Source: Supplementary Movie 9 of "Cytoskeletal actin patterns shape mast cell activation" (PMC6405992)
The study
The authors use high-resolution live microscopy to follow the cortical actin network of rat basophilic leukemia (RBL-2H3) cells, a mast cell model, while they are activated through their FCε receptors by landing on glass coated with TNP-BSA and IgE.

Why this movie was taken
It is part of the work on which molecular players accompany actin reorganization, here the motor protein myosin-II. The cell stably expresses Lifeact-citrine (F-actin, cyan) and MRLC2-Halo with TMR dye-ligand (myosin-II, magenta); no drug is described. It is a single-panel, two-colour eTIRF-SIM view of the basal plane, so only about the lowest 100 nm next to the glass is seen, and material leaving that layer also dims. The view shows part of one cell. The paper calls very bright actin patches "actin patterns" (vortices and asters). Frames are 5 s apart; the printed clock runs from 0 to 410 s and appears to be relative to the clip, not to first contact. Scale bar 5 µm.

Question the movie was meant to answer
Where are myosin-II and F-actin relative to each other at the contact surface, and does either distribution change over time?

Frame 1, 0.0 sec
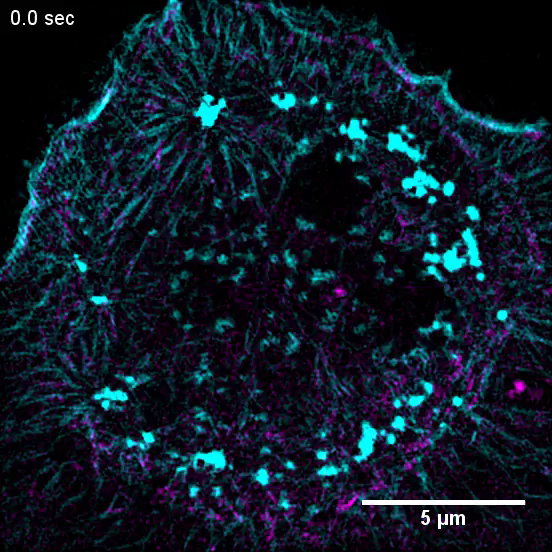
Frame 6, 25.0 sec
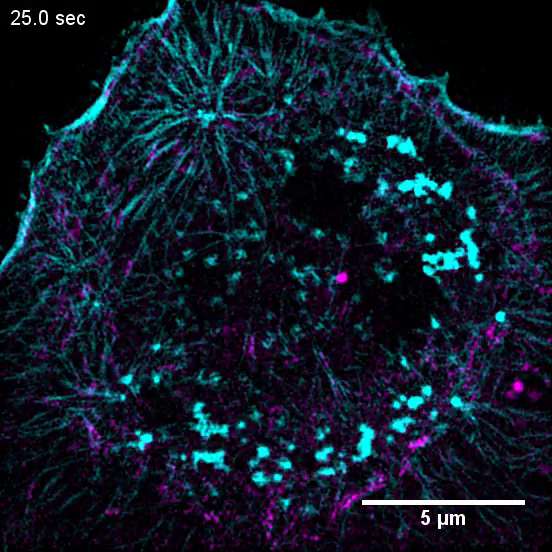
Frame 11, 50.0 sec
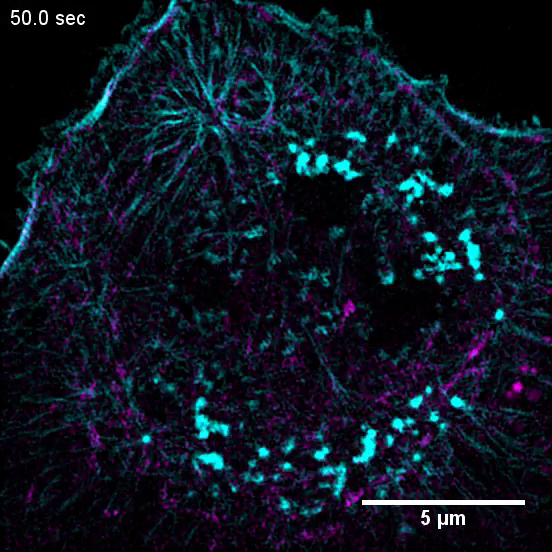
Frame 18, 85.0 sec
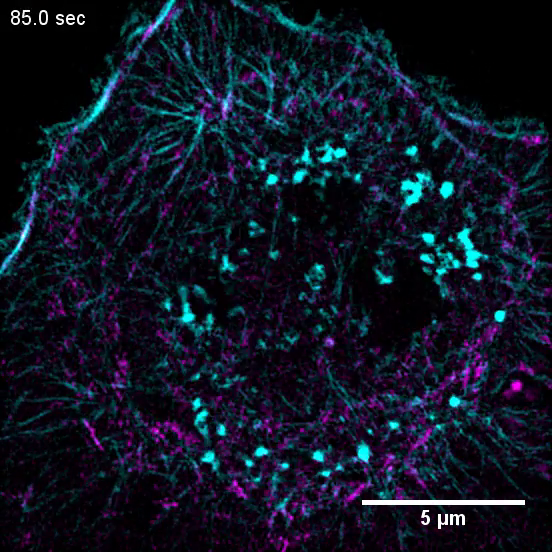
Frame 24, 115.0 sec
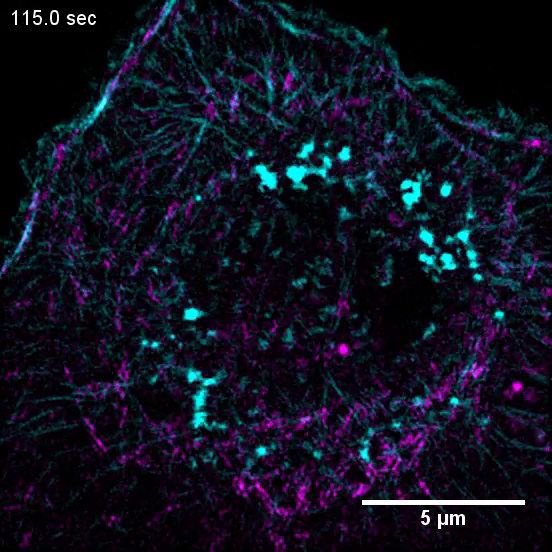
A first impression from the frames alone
Dense patches mark an inward-moving front that ends as the bare centre closes. Seen: patches repeatedly form along the borders of filament-poor areas (upper hole at 35-50 s, inner left at 75-90 s, 2-3 µm inside the former lower ring at 255-270 s). The enclosed area shrinks, myosin-II and fine filaments occupy the territory behind, and patches stop around the whole ring by about 335 s. Inference: patches may be nucleation bursts at the edge of uncovered contact, so they stop when no edge is left, with no need for a separate off-signal. An alternative is declining receptor signalling or a global drop in Arp2/3 activation.

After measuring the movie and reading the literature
Bright actin patches close in, but holes remain
In the one mast cell in this movie a ring of bright actin patches moves inward over about five minutes and fades out, as the authors report, but the largest bare hole is still open when the patches disappear, so running out of bare edge does not explain why they stop; what does stop them was not tested.

First what could not be tested: the cause of patch extinction. This is one cell with two labels and no activity reporter. The key test that could be run, whether new patches start nearer bare borders, did not support the idea by rank (169 births, p=0.16), though slightly more lie within 0.5 um (0.17 vs 0.09).

When a mast cell lands on antigen it clears actin from the middle of its contact and later rebuilds it. Movie 9 catches the rebuilding. The first reader proposed that patches form at bare edges and stop when no edge is left.

The inward movement is real in this cell. The hull around the patches shrinks from 113 to 26 um2 in about 305 s, roughly 10 nm/s, with one rise near 200 s and almost no movement on the right. All three named episodes can be seen. Patch loss is more than defocus: bright-to-fine actin contrast falls from about 4.5 to 2.2-2.6 and does not recover with brightness, although the steepest step falls on a brightness dip.

The ending is misdescribed. Of three holes followed, the largest never closes: 3.3 um2 at the start, 4.2 at 310 s, about 6 at the end. Patches vanish with that edge available. Late areas are inflated by dimming, but the hole is plain to the eye. Early extensions of patches were nearer holes, later ones not or only weakly so. Nor did vacated sites gain much myosin or any net filament within 60 s.

Two other cells help. In Movies 1 and 6 births during reassembly lie nearer the bare border than random positions, without radius matching. In Movie 1 about 200 patches remain after the centre fills, although their area had fallen threefold. Movie 6 never quite closes, so it does not test extinction. An edge may help place patches; losing it did not end them in the one cell that tests this.

The best reading is the authors' reassembly wave plus fading of patches across the contact, cause unknown. Loss was sector by sector and gradual before the final drop, which weakens a single switch.

The source paper reports the front, its speed (12 +/- 4 nm/s), the leading-edge patches and the following myosin, with this field in Fig. 3h, and says pattern number rises with complete reassembly. Contracting actin rings that annihilate are known from dorsal ruffles (PMC5481797). What is left is a small caveat: in one cell a hole outlives the patches.

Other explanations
1) Edge-dependent nucleation ending when edges run out. For: 3 of 3 rim episodes seen; early extensions nearer holes; births nearer the bare border than random in S1 reassembly frames 80-200 (e.g. 1.8 vs 2.6 um) and S6 frames 0-40 (1.8 vs 3.9 um at start); in S1 patch area falls from 48 to 16 um2 while the centre closes. Against: open right hole; births not nearer by rank test in the main movie; S1 patches persist after closure; S1 births within 1 um of the border are rarer than random after frame 170 (0.07 vs 0.10; 0.01 vs 0.07). As the stop rule 0.07; as a spatial bias on new patches 0.45.
2) Focus, bleaching, display as sole cause of patch loss: 0.05. For: dips at 315 and 345-360 s. Against: ratio stays low after recovery.
3) Myosin-II disassembles patches: authors' Fig. 3k for; my aligned average shows no peak. Main cause 0.2, one form of the decline above.
4) Travel of existing patches versus new births: the paper tracks patches travelling with the wave; I did not track single patches. Both probably occur; not separated.

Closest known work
PMC6405992 (source, opened): the same front, closing and myosin follow-up, in this very cell; differs only in stating no stop rule. Nearest outside paper opened: PMC5481797 (passages): circular dorsal ruffles as bistable fronts whose contracting ring annihilates; the same self-limiting geometry, but dorsal continuous fronts and no mast cells. PMC12111861 (review, passages): circular actin waves enclosing an actin-poor exocytic domain in Fc-receptor frustrated phagocytosis; no test of patch extinction in the passages read. Abstract only: PMC11378572 (mast-cell actin waves), PMC4448150 (actin depletion at the CTL synapse). Left as new: only that, in 1 cell, a hole outlives the patches.

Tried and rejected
Checks ran birth tests with a mask that dropped the permanently dark right hole: a check gave births farther from holes than random, a check gave births p=0.29 and extensions p=7.5e-5 nearer; both replaced by a check. A check hole areas and a check's dark-component line are not used (wrong seeds; no component found); a check corrects them. S6 bare area jumps at 480 s (41.9 to 188.7 um2) from a relative threshold; its last window is not used. In S1 disassembly (frames 20-60) births were farther from the border than random (3.9 vs 3.0 um), against a general edge rule. S1 births sit nearer the border than patches do, so faint flickering detections may contribute. Tests the claims need but not run: radius-matched controls in S1/S6, single-patch tracking, bleaching correction, closure time versus time since contact across cells, and Arp2/3 or receptor-activity reporters in this cell (no such data in this movie). Events within one cell are not independent, so p values are descriptive.

